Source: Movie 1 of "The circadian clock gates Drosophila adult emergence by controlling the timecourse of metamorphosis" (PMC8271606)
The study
The authors image individual Drosophila through the last days of metamorphosis, in constant darkness after entrainment to light:dark cycles, to ask how the circadian clock influences the time at which adults emerge from the puparium.

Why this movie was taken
It illustrates their single-animal imaging assay. It shows the head of one wild-type animal inside its puparium, whose operculum was removed beforehand; Movie 2 shows another animal of the same age. There is no fluorescent marker. The image is greyscale, under oblique 840-nm illumination, to which the fly clock is blind. Bright patches are light reflected from the surface of the translucent pupal cuticle around the head; fluid lies between this cuticle and that of the developing adult. Any arrowheads were added by the authors to mark regions of the head. Single panel; one image about every 12 min; the printed clock (hh:mm) runs from 00:00 to 23:00. No scale bar is given.

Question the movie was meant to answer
Does the appearance of the head surface change during the final stretch of metamorphosis, and if so when, where and how?

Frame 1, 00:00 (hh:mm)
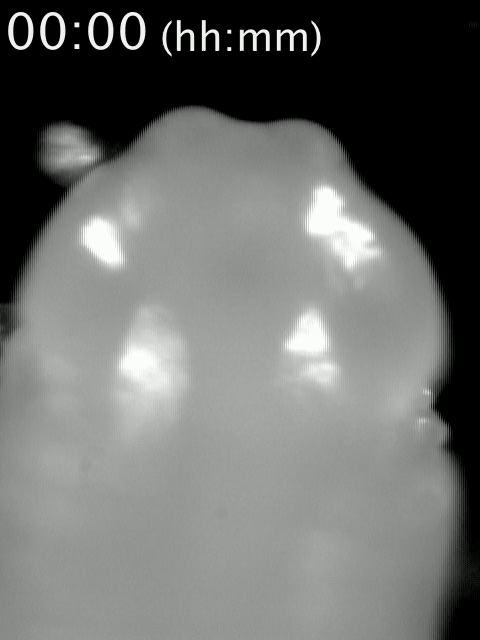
The animal is a pharate adult: a nearly finished fly still wrapped in its pupal cuticle inside the puparium, here opened at the front so the head is exposed. Between the translucent pupal cuticle and the new adult cuticle lies fluid. In insects generally, moulting fluid helps separate and digest the old cuticle and is resorbed before the animal sheds it. Falling ecdysteroid levels permit the last steps of adult maturation, and ETH and eclosion hormone then help trigger the emergence behaviour. Clocks in the brain and the prothoracic gland bias emergence toward certain times of day, so a visible landmark late in development would show whether the clock acts on the completion of metamorphosis, on the final trigger, or on both. In constant darkness, any timing must come from the internal clock rather than from light.

At this point the head appears to be still sealed in an intact, fluid-backed cuticle. Its outline is smooth and rounded, with two low anterior swellings, and the reflections form a few broad patches on each side. No eye facets or bristles stand out, probably because the fluid keeps the pupal cuticle off the adult surface and reduces optical contrast there. A single frame cannot tell whether resorption has begun.

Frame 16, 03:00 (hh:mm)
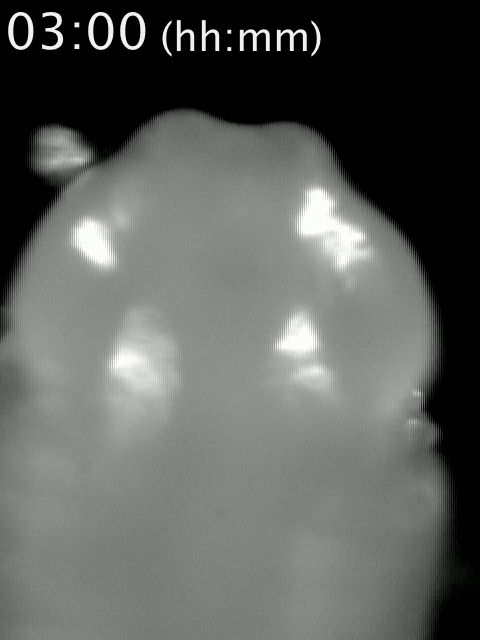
The head stays sealed and fluid-backed for these three hours: the pupal cuticle keeps its smooth outline and two anterior swellings, and the reflections hold nearly the same shapes on both sides. If fluid were being removed in bulk, the pupal cuticle should settle onto the adult head, wrinkling or breaking up those patches and letting facets or bristles show through. None of that is visible, so any resorption has not yet visibly altered the surface. The small sideways shift carries the whole head together, so it is not local remodelling.

The animal itself does change in one way: it scatters steadily less light. The body dims by about 15%, the anterior swellings by about 14%, the mid-face by about 9% and the eye regions by 6-8%, while the fragment beside the head stays equally bright, so a weaker lamp does not explain it. The regional pattern points to maturing tissue, probably darkening of adult structures or clearing of scattering material beneath the pupal cuticle, though the frames cannot say which. For the surface itself, this interval serves as a stable baseline for later changes.

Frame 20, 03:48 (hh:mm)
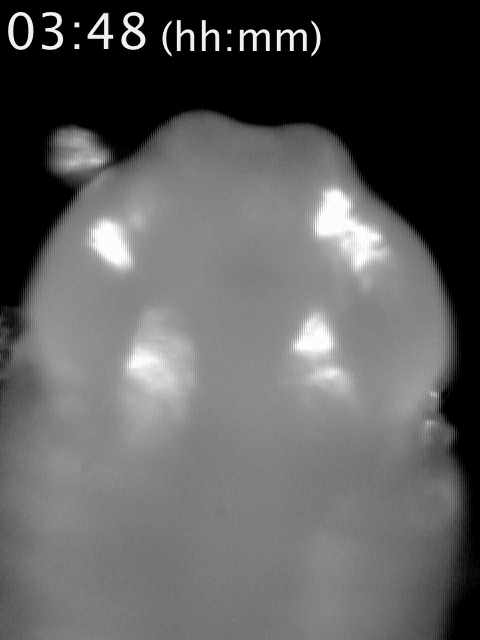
The pharate adult's head remains sealed, with no visible step toward clearing the fluid between the two cuticles over these 48 minutes. The pupal cuticle keeps its smooth contour, and its reflections hold their outlines even as the animal shifts, including the notched anterior patch and the paired posterior patches on one side. That argues against the pupal cuticle sagging or wrinkling onto the adult head, and no facets or bristles emerge beneath it.

The displacement comes mostly in the last 12 minutes and carries the head, body and adhering fragments together. It is therefore probably movement of the whole preparation; a brief movement of the animal jolting it is possible, but nothing shows an independent head movement. The baseline now extends to nearly four hours. Slow resorption or enzymatic digestion of the inner pupal cuticle could still be under way without altering the surface reflections, so this stability does not show that late maturation has paused.

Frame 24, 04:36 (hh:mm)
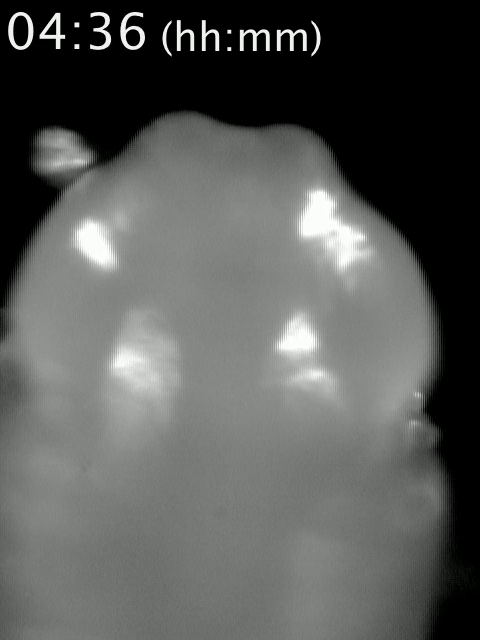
The pharate adult's head shows no visible step toward emergence over these 48 minutes. The pupal cuticle still appears to stand off the adult surface on a fluid layer. Its contour stays smooth, the anterior and posterior reflections keep their individual shapes and spacing, and no bristles or eye facets come through. The posterior triangular patch looks marginally crisper, but this is too slight to treat as the cuticle settling onto the head.

The head, body and adhering fragments again shift together, back and forth between successive images, without bending or separating. This strengthens the reading that the preparation or stage is moving rather than the fly.

The quiet baseline now exceeds four and a half hours. Either bulk fluid resorption at the head has not begun, or it is still too slow to alter the overlying cuticle. Hormonal and cuticular maturation are probably continuing beneath, but this view cannot report them.

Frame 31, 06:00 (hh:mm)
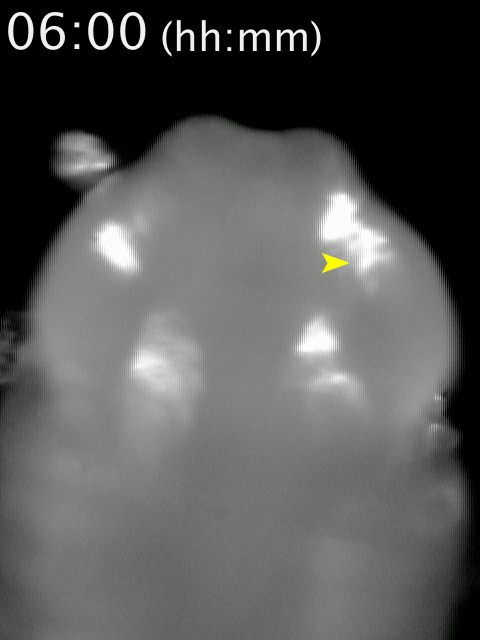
The pharate adult's head still shows no resolvable change: its pupal cuticle remains smooth and apparently held off the adult surface by fluid. The authors' arrowhead appears at 05:48 beside the jagged rear part of the anterior patch on one side, in the front-lateral region of the head. There the small prongs keep the same arrangement they had at 04:36, with differences no larger than those between neighbouring images, and the patches elsewhere are equally stable. The arrowhead therefore singles out a place to watch but is not itself evidence that the cuticle has moved.

If fluid resorption starts locally, the first sign would probably be fine creasing or reshaping of this reflection while others stay unchanged, since reflections are sensitive to small changes in surface tilt. A very early change below the resolution of this view remains possible. The quiet baseline now reaches about six hours, with head and body again shifting together.

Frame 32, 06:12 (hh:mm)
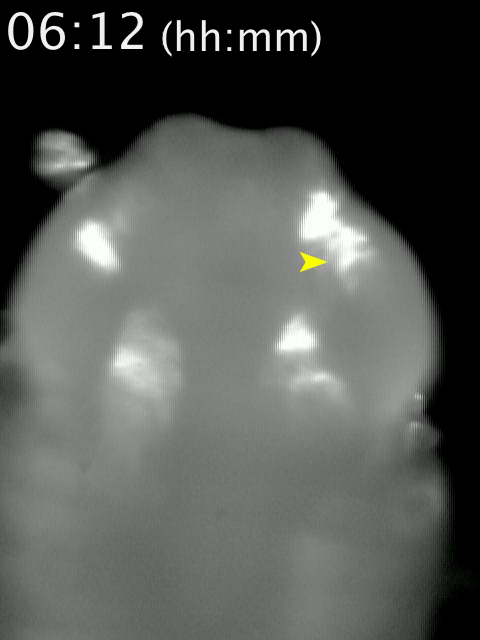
The pharate adult's head does not visibly change in these 12 minutes: the pupal cuticle still appears to be held off the adult surface by fluid. At the site the authors marked, the jagged reflection keeps its prongs and the faint tail behind it, and its spacing from the posterior patches is unchanged. Head, body and adhering fragments all shift sideways by about the same amount, so the preparation has moved and the cuticle has not been locally remodelled.

The reflections survive this displacement without changing shape, which shows that a shift of this kind does not itself mimic creasing. A later change confined to the marked region would therefore be more convincing as a real change in the cuticle or the fluid beneath it. Slow resorption too small to alter surface tilt remains possible, and the frames cannot say whether the hormonal steps toward emergence are advancing.

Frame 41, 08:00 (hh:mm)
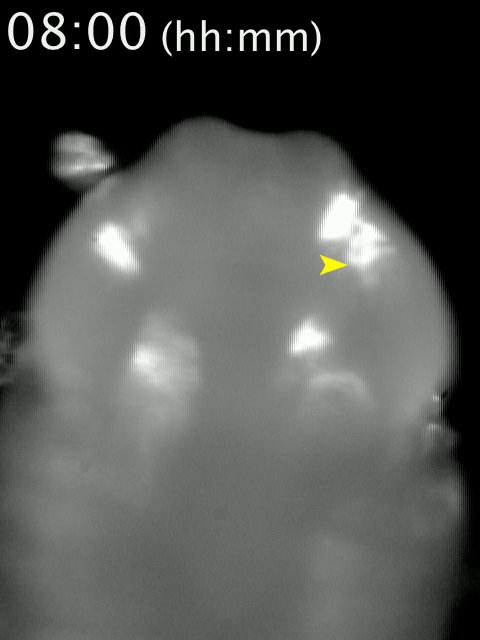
The pupal cuticle begins to reshape on one side of the head. The change is first clear behind the site the authors marked: soon after 06:12 the curved posterior reflection on that side fades into a smoother arc, mostly by 07:36, and the triangular one beside it begins to lean. The jagged front-lateral reflection at the marked site changes more slowly until about 07:00, becomes more compact by 07:12-07:48, and by 08:00 encloses small dark gaps. The large patch touching it squares off slightly at the end.

The reflections on the other side change far less, and the head outline holds, so a shift of the preparation or general dimming explains this poorly. The cuticle has probably tilted or creased slightly on this side, as would happen if the fluid beneath began to thin there. Resorption is a guess, however: the fluid itself is not visible, and a small movement of the adult head could also press on the cuticle. Persistence or spread would favour resorption. No facets or bristles appear, so any fluid loss is still limited.

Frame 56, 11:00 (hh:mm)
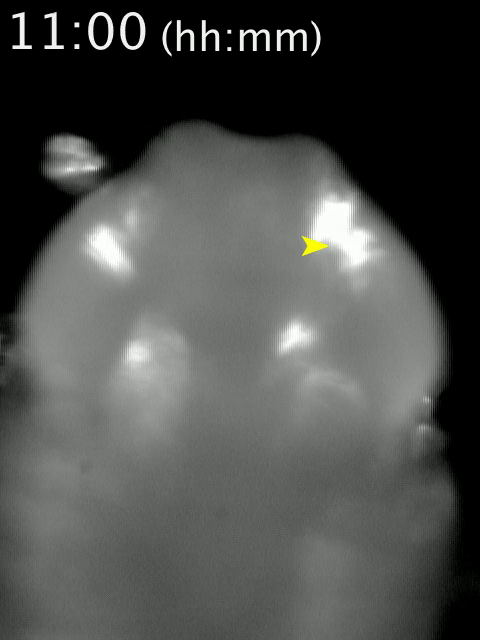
The pupal cuticle is now changing in several places, which favours slow, continuing remodelling over a brief push from the head. The crease-like change at the marked front-lateral site persists: its dark gaps fill in, and by 10:36 it fuses with the larger patch in front and stays fused. The authors' arrowhead has moved forward to that junction.

On the other side, the broad posterior reflection gradually condenses a small bright core, mostly by 10:00, within a persisting dimmer halo, and a faint spot beside the anterior patch sharpens. Change on both sides, front and back, is expected if the cuticle were beginning to settle over a thinning fluid layer. Part of the late change is movement instead: at 10:36-10:48 the front of the head draws back very slightly beside the fragment and several reflections change at once, including the narrowing of the posterior triangle on the marked side. Most of that is undone by 11:00, although the triangle stays slimmer than before. Resorption is still an inference. With no facets, bristles or extensive wrinkling visible, substantial fluid probably remains.

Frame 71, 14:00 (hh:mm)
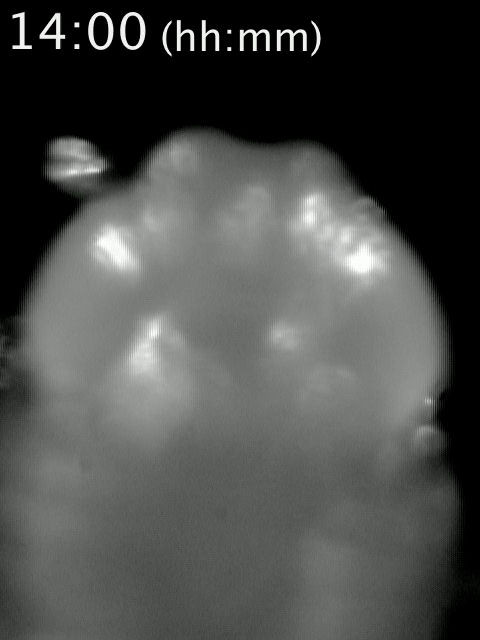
The pupal cuticle over the front of the head is losing its smoothness, probably as the fluid beneath it thins and it settles onto the uneven adult surface. At the marked front-lateral site, the merged reflection notches at its anterior end by 11:36, splits into lobes by 12:24, and is a chain of fine spots by 14:00. The breakup advances forward, and faint mottled reflections appear near the frontal midline from about 12:24 and over the anterior swelling opposite the marked site by 13:48, so the fine relief is spreading.

The fly also moves twice. At 13:12 and again at 13:36 the front of the head draws back beside the stationary fragment, by about 2% and 1% of head width, and each time the posterior reflection on the marked side fades while its counterpart grows. Each change has largely reversed 12 minutes later. Because the fragment stays put, this is a retraction or roll of the animal inside the puparium and not of the preparation. It cannot readily explain the breakup, which began earlier and persists afterward, but it shows that posture alters which relief catches the light. Resorption remains an inference, and no bristles or facets are clearly resolved.

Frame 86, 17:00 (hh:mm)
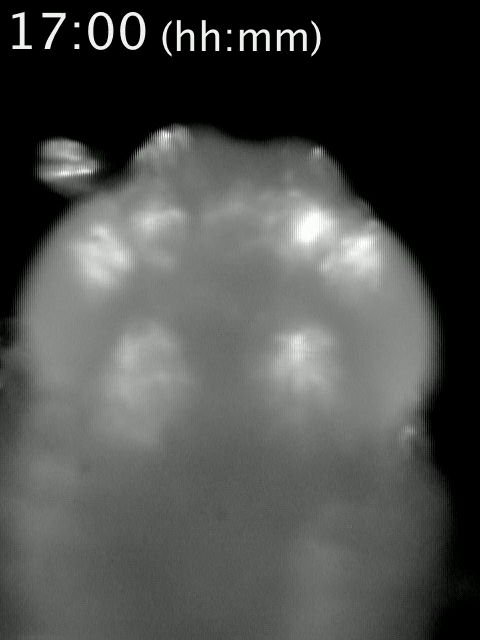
The pupal cuticle is now losing its smooth, fluid-backed form on both sides of the head, probably because moulting fluid continues to withdraw and the cuticle drapes onto the adult surface. The anterior swellings join in: fine bright ridges appear at 14:24 over the swelling opposite the marked site and form a row along its margin by 15:36, while the swelling on the marked side gains only a small glint.

The front-lateral patch opposite the marked site stays compact until about 15:36, then becomes a broader, fainter, streaked patch by 17:00. The marked site, which broke up hours earlier, instead regroups its spots into two textured patches, so the folds are still shifting. Farther back, the reflection opposite the marked site loses its bright core while its counterpart grows into a radiating patch. A roll could contribute to this exchange, but not readily to new fine relief at several sites.

The change thus reaches the opposite side later, and there it appears on the anterior swelling before the front-lateral patch. The overall contour is nearly unchanged, so the cuticle has wrinkled without the head visibly expanding; emergence has not begun.

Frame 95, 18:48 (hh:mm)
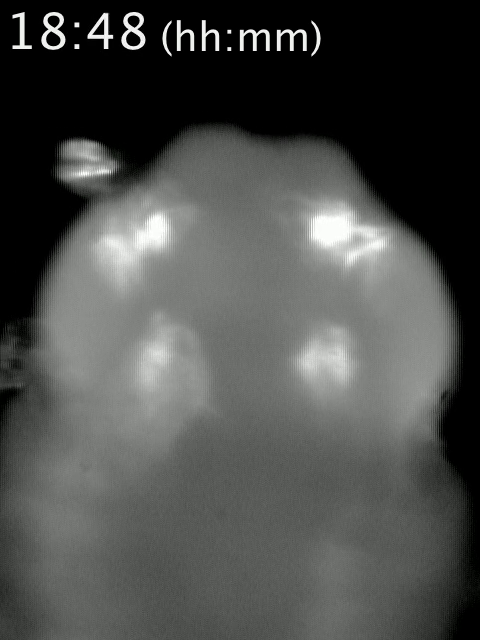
The pupal cuticle is still being reshaped, now as a simplification rather than a further spread of fine wrinkles. The ridges on the anterior swelling opposite the marked site shrink to two spots by 17:36, are still there at 17:48 and vanish within the next 12 minutes, while the front of the head lies slightly farther forward by 18:00 than at 17:00. The frontal-midline mottling fades, flickers back at 17:48 and weakly near 18:24, and is absent at 18:48. The relief at the front is therefore temporary, or visible only at certain tilts.

Over the same hours the front-lateral reflections sharpen on both sides. The marked side forms an angular loop around a dark gap by 18:00, and the opposite side's diffuse streaks condense into two bright patches, so the two sides now look more alike.

Posture probably explains part of this: at 18:48, when the mottling is gone, the front has just drawn back by a little under 1% of head width. Fluid redistribution, or a thin cuticle tightening over the front, could contribute. The outline shows no clear expansion, and no ptilinum protrudes, so emergence is not visible.

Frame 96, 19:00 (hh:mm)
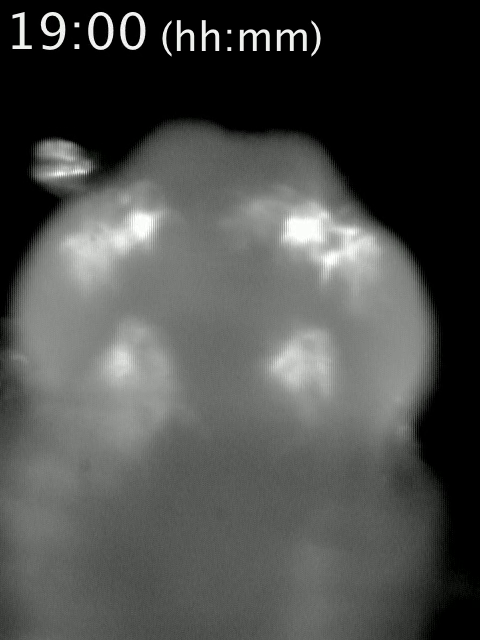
The pupal cuticle's fine relief returns within these 12 minutes as the fly pushes its head forward again, so it has not settled into a smooth, tightened sheet over the front. Both anterior swellings move forward beside the stationary fragment by about 1% of head width, undoing the small retraction seen at 18:48; the step is larger than the usual variation between images. At the marked site, the angular loop gives way to a branched, speckled patch, and faint mottling reappears toward the frontal midline on that side. Opposite, the two front-lateral patches become linked by a grainy bridge, while the posterior reflection on the marked side sharpens into a more angular shape.

A thin, flexible cuticle draped over little remaining fluid would probably refold this readily when the fly beneath moves slightly. The larger sideways shift carries everything together and explains little. One interval cannot show further fluid loss; the head's width changes little, and no emergence is visible.

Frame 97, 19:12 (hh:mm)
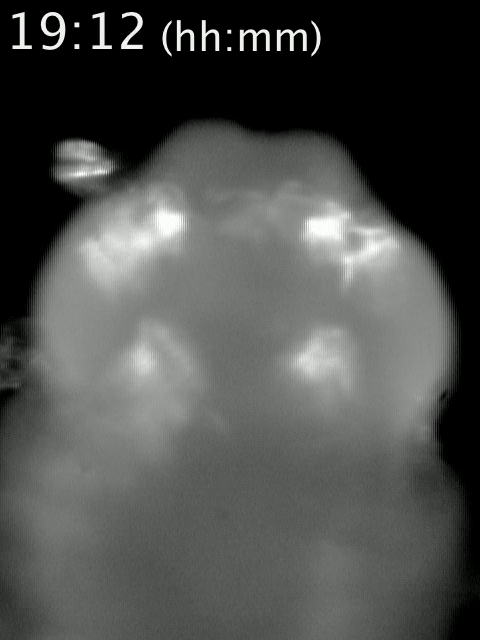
The pupal cuticle keeps refolding over the front of the head, and its fine relief now reaches across the frontal midline. The faint mottling that was mainly on the marked side at 19:00 extends as weak streaks toward the opposite side. There, the grainy bridge fills into a broader continuous patch, with a faint arc around a darker gap just in front of its brightest spot. At the marked site, the speckled haze clears and thin, sharp struts again frame a dark gap, resembling the earlier angular loop. The folds thus seem to return to preferred positions, as a slack cuticle probably would when draped over fixed relief on the adult head with little fluid between.

The large sideways shift carries head and fragment together. The anterior swellings hold the position gained at 19:00 without advancing further, so the refolding in this interval continues without a new push. Midline mottling has come and gone before, so its spread needs to persist before it can count as further fluid loss. Emergence is not visible.

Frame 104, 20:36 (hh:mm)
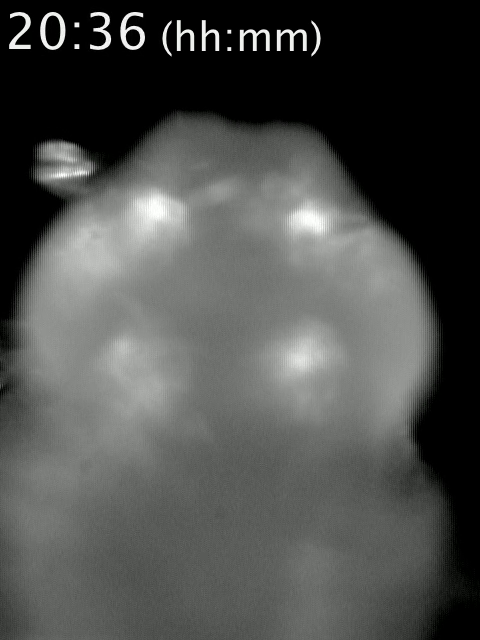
The pupal cuticle is changing from sharply folded to softer and finely textured, probably because it now lies closer to the adult surface, with less fluid between them. The marked front-lateral site dims by 19:24, and its struts dissolve by about 20:12 into a faint haze with a thin line behind a compact patch. On the opposite side, the grainy bridge breaks by 20:00 into a bright front patch and a dim, speckled rear one. Both posterior reflections lose their angular detail, while the adhering fragment stays crisp, which argues against simple loss of focus.

The midline relief persists but reorganises into an oblique streak, clear by 20:24. The anterior swellings also advance gradually beside the fragment, by about 2% of head width, and the one opposite the marked site becomes more angular. A slow forward push or tilt by the fly fits this, and closer draping over the antennal region could contribute. A slow tilt could explain some of the softening too. The head's width is unchanged, and no ptilinum or emergence is visible.

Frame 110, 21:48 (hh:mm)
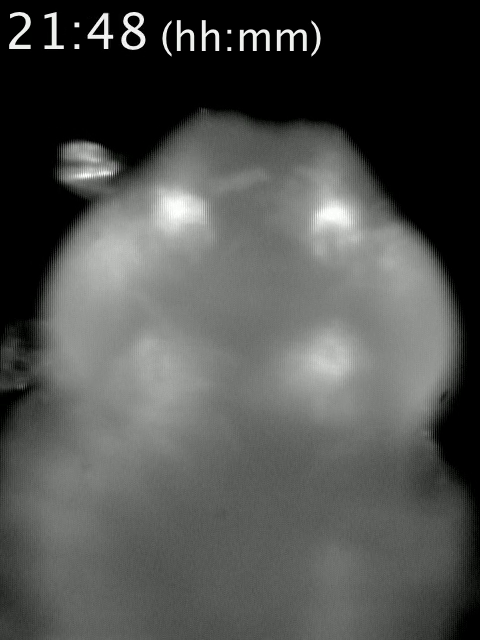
The pupal cuticle now changes slowly instead of refolding abruptly, probably because it has little fluid left beneath it and is settling onto firmer adult relief. The oblique streak near the frontal midline persists from image to image, sharpens into a narrow bar by 21:00 and lies slightly farther forward by 21:48, when a weaker arc shows across the midline. Its stability suggests a fold held by something beneath, perhaps the antennal region, though no antenna can be identified.

Fine relief is not simply disappearing. Behind the compact patch at the marked site, two prongs around a dark gap form by 20:48 and are clearest from 21:36. Opposite, the speckled rear patch smooths into a diffuse glow and its posterior reflection fades, while the marked side's posterior reflection turns from a bright core into a rounder, mottled patch by 21:36.

A slow tilt could contribute. The swelling opposite the marked site is slightly more pointed, but head width holds and no ptilinum or emergence is visible.

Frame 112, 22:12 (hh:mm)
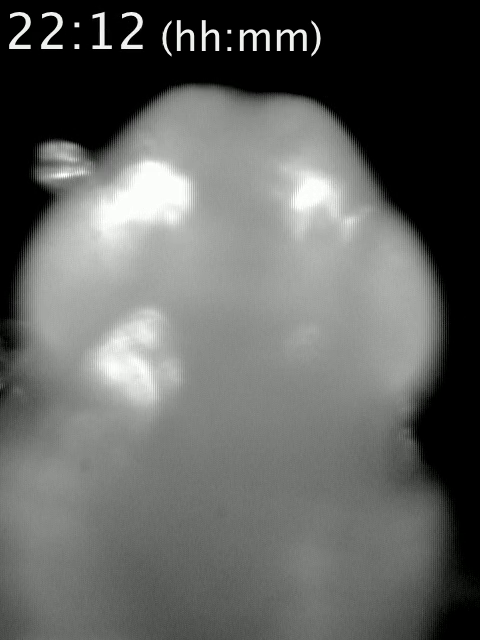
The pharate adult pushes out the front of its head abruptly, the largest change of shape so far, probably because muscle contraction drives haemolymph forward. By 22:00 little differs except that the midline bar fades somewhat. By 22:12 both anterior swellings have advanced by about 6% of head width and filled out, their pointed margins becoming smooth domes, while the fragment stays level beside them. The front-lateral reflections move forward by a similar amount, but the posterior reflection opposite the marked site advances much less and the head grows little wider. That favours extension of the front over displacement of the whole head.

The whole animal also brightens in the same step, the mid-face by more than a quarter and the body and eyes by about a tenth, while the fragment barely changes. The earlier loss of scattered light is thus suddenly reversed, most strongly at the front. Fluid or air moving inside the head, or a stretched and newly glossy surface, could do this; the frames do not separate them.

In emerging flies, rhythmic contraction of thoracic muscles expands the ptilinum (PMC7225733). The rounding would fit its onset, but no separate sac or cuticle tear is visible. The posterior reflection on the marked side almost vanishes while those opposite enlarge, which suggests some roll as well. The midline bar disappears, so that fold was not firmly held. A change this sudden looks more like movement or pressure than resorption.

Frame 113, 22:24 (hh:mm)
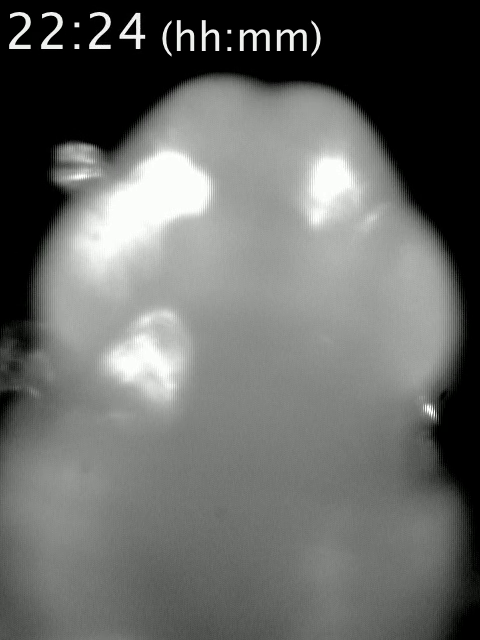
The pharate adult keeps pushing the front of its head forward, so the jump at 22:12 was not a passing twitch. Both anterior swellings advance by another 3% of head width beside the fragment and become fuller domes, while the head's width changes by only about 1%. The added brightness of head and body is kept. Front-lateral reflections move forward on both sides, but the rear one opposite the marked site hardly advances. This again favours extension of the front over displacement of the whole head, though reflections can slide over a surface and are not fixed landmarks.

Haemolymph pressure beginning to inflate the ptilinum would fit; in other work, ptilinum extension is seen shortly before eclosion (PMC5489222). A forward push or pitch of the head could look similar. The pupal cuticle also looks more taut: at the marked site, faint streaks toward the midline vanish and the main reflection becomes compact, probably because pressure is smoothing slack folds. The opposite patch broadens backward, so some roll may persist. No tear, separate sac or emergence is visible.

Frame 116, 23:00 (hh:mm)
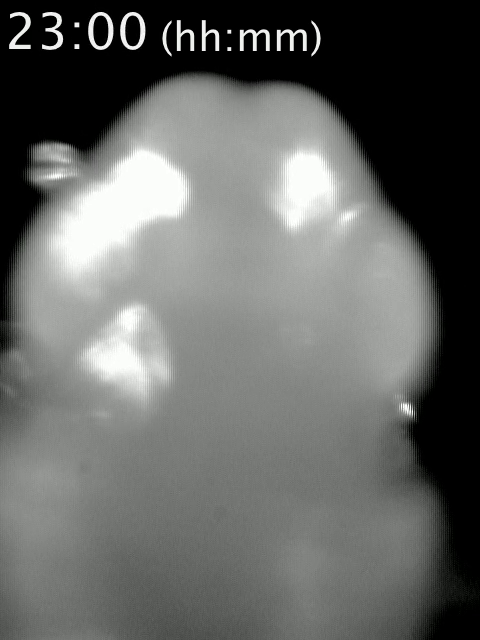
The pharate adult holds its head front in the new forward position but pushes no farther, so the advance seen from 22:12 to 22:24 was a step followed by a plateau. The anterior swellings keep their domed shape, their cleft and their lead over the fragment, and the head stays as bright as at 22:24, while head and fragment shift sideways together. A lasting change of internal pressure or posture fits best, and a ptilinum held partly extended remains possible; images 12 minutes apart could not show rhythmic pumping.

The pupal cuticle is still adjusting slightly, probably by small tilts or residual settling. Front-lateral reflections fill out on both sides, the posterior one opposite the marked site turns from an arc into a compact peak, and faint speckling returns posteriorly on the marked side by 23:00.

The movie ends before emergence is seen, although the authors place this animal's emergence at around 23 h, so the step probably belongs to its final hour. The most informative earlier landmark remains the local loss of smoothness, beginning on the marked side soon after 06:12 and reaching the other side hours later, consistent with gradual fluid resorption that is never seen directly.

